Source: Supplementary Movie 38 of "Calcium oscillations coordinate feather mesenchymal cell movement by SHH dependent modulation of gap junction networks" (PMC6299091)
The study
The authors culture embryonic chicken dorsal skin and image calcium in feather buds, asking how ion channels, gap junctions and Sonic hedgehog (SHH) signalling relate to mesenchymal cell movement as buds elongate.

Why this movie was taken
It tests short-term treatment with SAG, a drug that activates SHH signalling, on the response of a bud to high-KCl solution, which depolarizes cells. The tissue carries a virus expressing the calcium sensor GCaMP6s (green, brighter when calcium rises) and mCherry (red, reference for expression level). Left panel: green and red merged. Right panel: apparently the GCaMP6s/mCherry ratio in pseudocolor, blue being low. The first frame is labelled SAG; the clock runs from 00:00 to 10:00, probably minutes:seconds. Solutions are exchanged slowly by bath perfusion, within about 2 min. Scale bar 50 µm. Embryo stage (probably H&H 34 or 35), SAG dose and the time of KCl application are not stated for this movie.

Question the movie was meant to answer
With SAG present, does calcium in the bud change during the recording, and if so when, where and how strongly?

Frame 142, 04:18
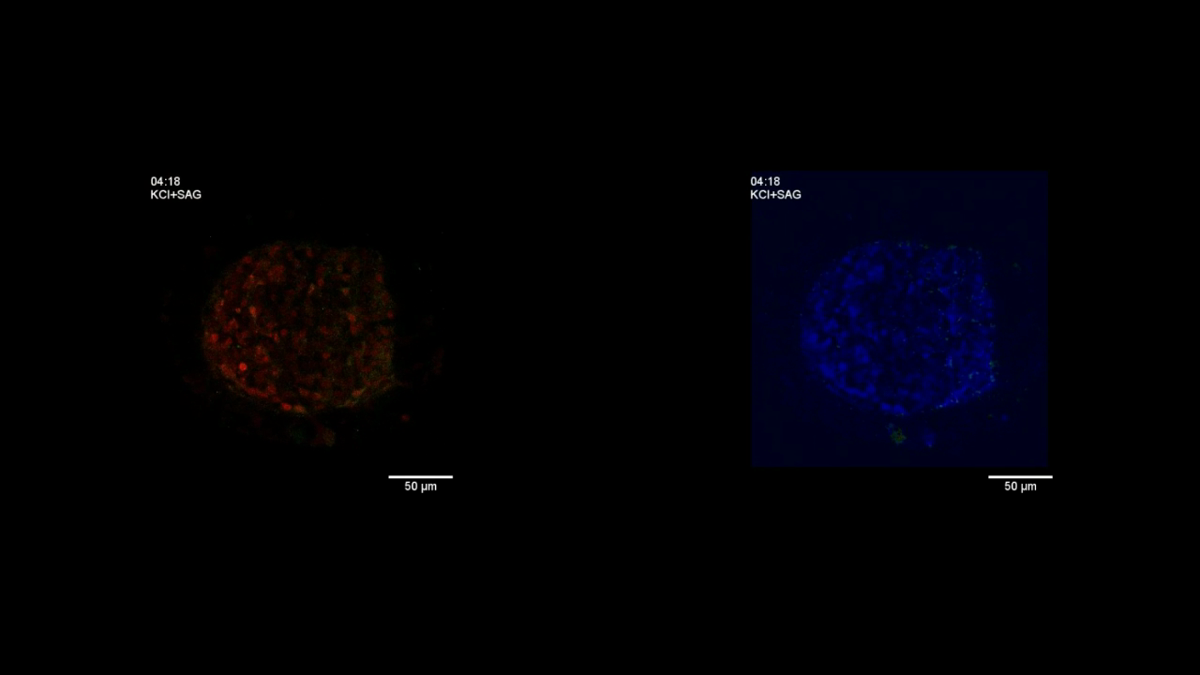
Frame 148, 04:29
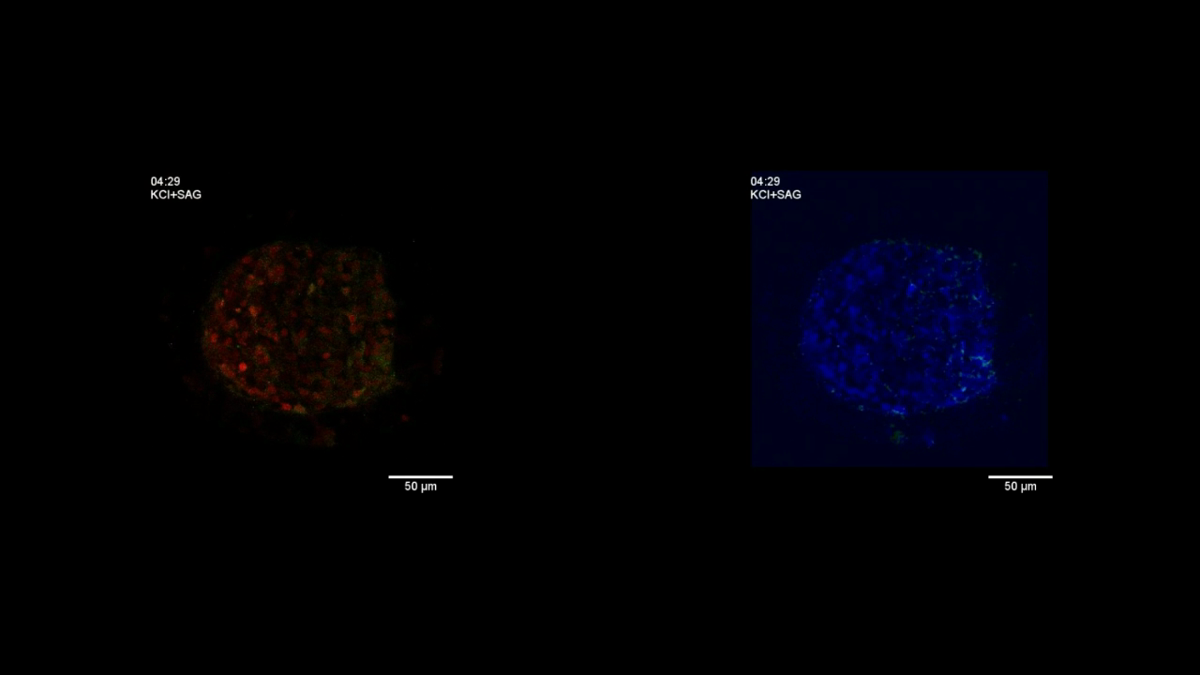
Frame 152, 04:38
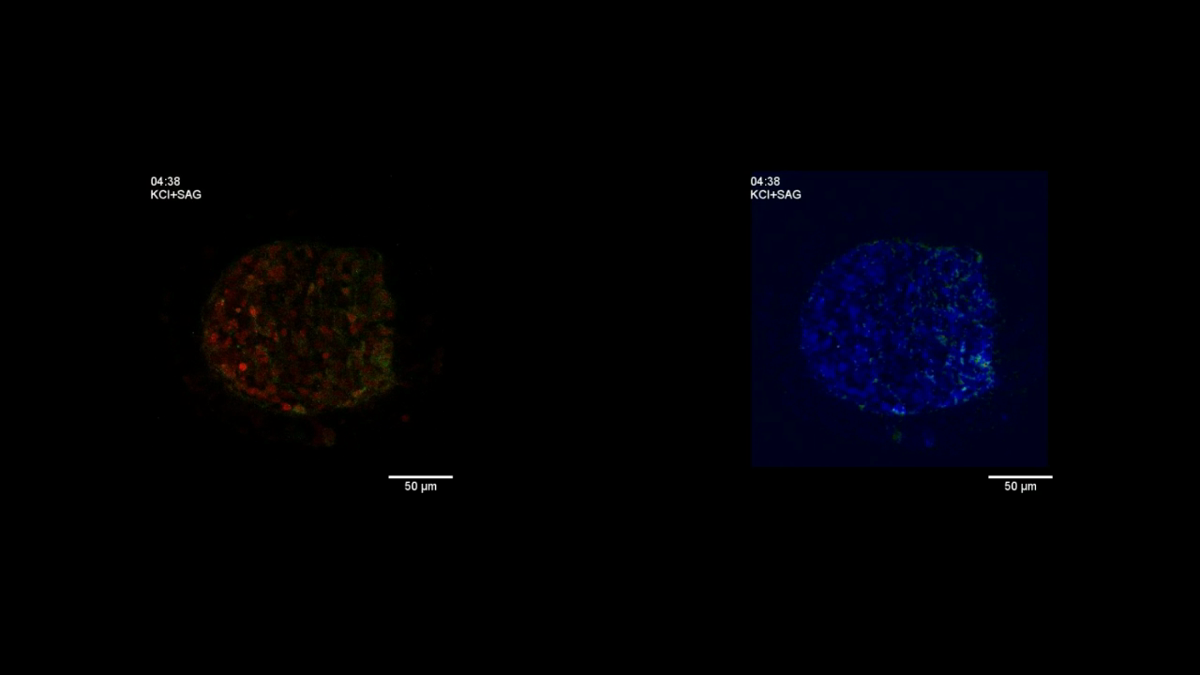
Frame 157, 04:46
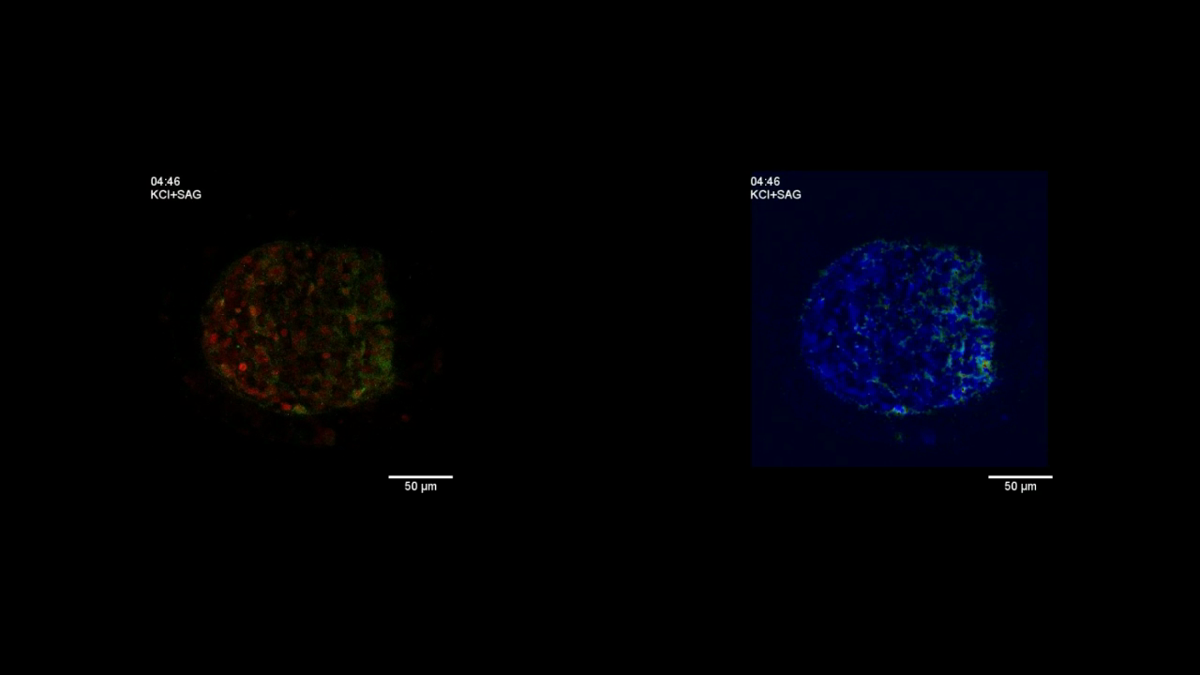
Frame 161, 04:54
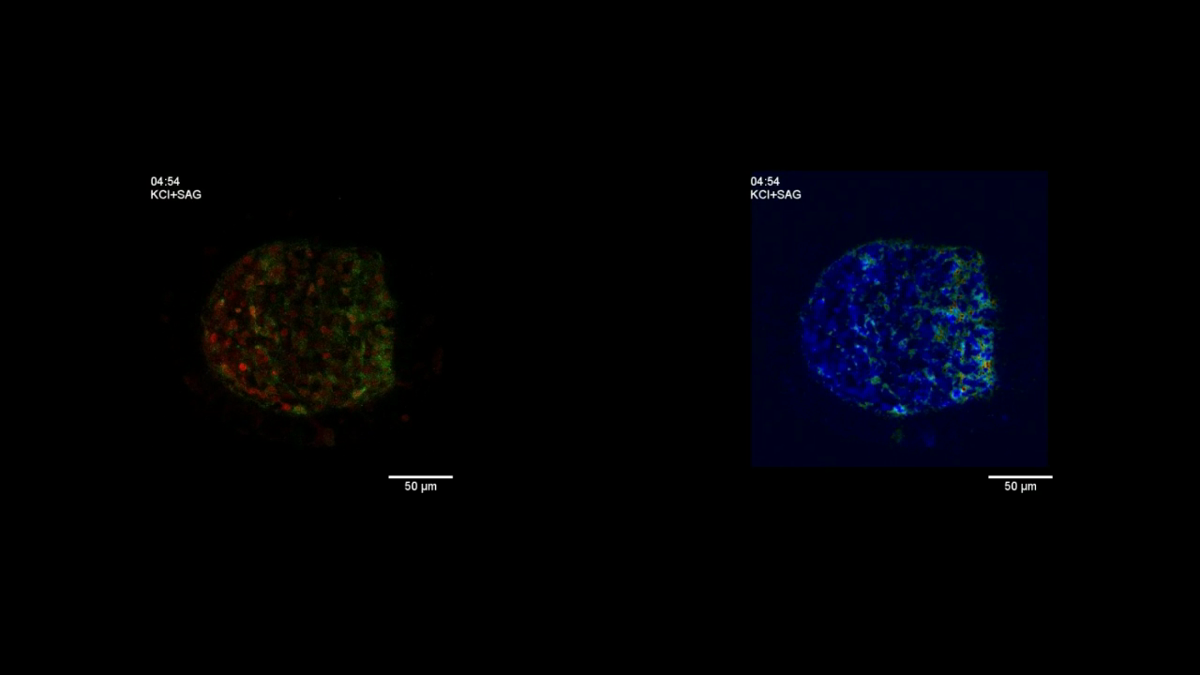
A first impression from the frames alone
KCl response is steeply graded in size but almost shared in timing. Frames: from about 04:00 GCaMP6s rises across the whole core. The ratio rises about six- to sevenfold on the straight side and about twofold at the rounded edge, yet each region reaches half of its own rise between about 04:38 and 04:52. The apparent inward spread is mostly weaker cells crossing the visible threshold later. Inference: the cells share a common depolarization but differ in calcium channels, calcium removal or sensor range, so the bud seems to carry a built-in axis of excitability that slow KCl delivery does not create. The study's other movies (cyclopamine bud, untreated younger bud) are also one-sided, so SAG need not cause it.

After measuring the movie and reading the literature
Potassium response differs in size, barely in onset
In one chick feather bud bathed in high-potassium solution, calcium began rising nearly everywhere at about the same time but rose far more and lasted longer on the side that is probably the rear; the rear bias in size is already reported by the authors, and the timing pattern did not hold in every other bud.

High potassium depolarizes cells and opens voltage-gated calcium channels. The question is whether one side of a feather bud responds more because potassium reaches it first or because its cells differ. Voltage, local potassium, inflow direction and sensor calibration were not recorded, so cause stays untested.

In this SAG-treated bud the size difference is real. From rounded to straight side the ratio peaks at 1.9, 2.8, 4.2, 3.9, 4.9 and 7.2 times baseline, with the straight side larger in 11 of 11 block rows. Timing is nearly common: 135 of 138 responding blocks reach half their own rise within 20 s of the median. A fixed brightness threshold still creates an inward front, crossed at 265 s near the straight side, 288 s in the middle and never at the rounded side. The first reader was right on this.

Two corrections matter. The weak side reaches half-rise slightly first, 281 v 290 s, in 11 of 11 rows, the wrong order for delivery from the strong side. It also ends sooner: half-decay is 383 v 421 s, and 16 of 53 weak-side but 0 of 38 strong-side blocks halve before the KCl label ends. Without the edges the decay difference shrinks to 15 s and the peak difference is not significant.

The other buds limit the claim. Size is graded the same way in 3 of 4 other KCl buds, including two untreated H&H34 buds, but not in the H&H35 explant. Timing is worse: no side leads in 2 of 4, while the strong side leads in the H&H34 strip (6 of 6 rows, 4 s) and explant (8 of 10). Longer strong-side responses are clear in 1 of 4. So 'built-in axis' and 'not created by slow delivery' hold, at most, for some buds.

I favour posterior-biased calcium entry or retention, about 50%. Excess sensor damping anterior calcium is the strongest rival: the authors raised it and used whole-bud regions because of it. Red intensity did not predict response once position was included, and calcium re-addition in another bud gave the opposite bias, but neither test is decisive. Tilt of the section is open.

The paper already describes posterior KCl influx and heterogeneous channels. It reports this movie as no SAG effect, n=2/2. I found no regional onset or decay in the text or figures read, or in the searches, but the Supplementary Fig. 4 panels could not be displayed. What remains is modest: a threshold effect explained, and a possible difference in duration.

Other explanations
1. Potassium arriving from the strong side. Creating this bud's gradient: about 8%; contributing in other buds: about 25%. Against here: weak side first in 11 of 11 rows; diffusion over 160 um takes seconds to tens of seconds (estimate). For: strong side leads in M2 and M4; inflow direction unknown; a uneven epithelial barrier could hold local K+ lower on one side.
2. Excess sensor damping anterior calcium (authors could not exclude it): about 20% as main cause. For: red brighter on the weak side in M38 and M37 (R0~x rho -0.34, -0.51). Against: no independent red effect; buffering should slow decay but the weak side decays sooner; saturation would make the strong side early; an instantaneous sensor curve cannot shift peak time; M10 shows the sensor does not always read higher on the right. Limited because red also depends on depth and M10 is another bud.
3. Tilted section mixing posterior with distal or depth: about 30% as contributor. For: H&H35 strip distal bias and uniform M5. Not testable in one plane.
4. Graded gap-junction coupling or CRAC sustaining calcium: about 25% as contributor. Carbenoxolone lowers the response and Connexin-43/STIM1 are posterior-distal in the paper. Peak is also later on the right in M10 (10 of 13 rows), so duration may not be a voltage-channel property.
5. SAG causes the bias: about 3%; M37 and untreated M2, M4 are also biased. SAG causing the weak-first order cannot be excluded: only this bud shows it.

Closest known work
Nearest: PMC6299091 (opened, the source): same assay, posterior-biased KCl response, stage dependence, VGCC and gap-junction dependence, and the sensor-damping caveat. What is left as new: the visible inward spread in this bud is a threshold effect, and its weak side peaks and decays earlier (one bud; similar decay in M4).
PMC11161087 (opened): gap junctions in feather patterning; cites the source for calcium, no KCl map in the passages read.
PMC3221679 (abstract only): channels and calcium oscillations in chondrogenic cells, no tissue axis.
PMC7711227 (abstract only): KCl depolarization in cultured neurons.
PMC11550887 (abstract only): calcium indicators act as buffers.
Six searches found no other feather-bud KCl timing study.

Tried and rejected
Strong-side-first wave in this bud: rejected (11 of 11 rows weak side first). The same rejection FAILS for M2 and M4, where the strong side leads; my first draft called M4 too noisy to time and wrongly counted M2 as supporting. Scaled copies of one time course: rejected after about 290 s. mCherry as sole cause: no independent effect. Drift: at most 1.3 px. Graded duration as a rule: not significant in M37 and M5. Label-change searches in checks looked in the wrong place and found nothing; a check found it for the main movie only, so KCl-off time in other movies was not used. The CRAC bin table was cut off; block values from checks are used. Masks differ between checks (convex hull, cropped) and 37 (no hull); the main-movie result holds in both.

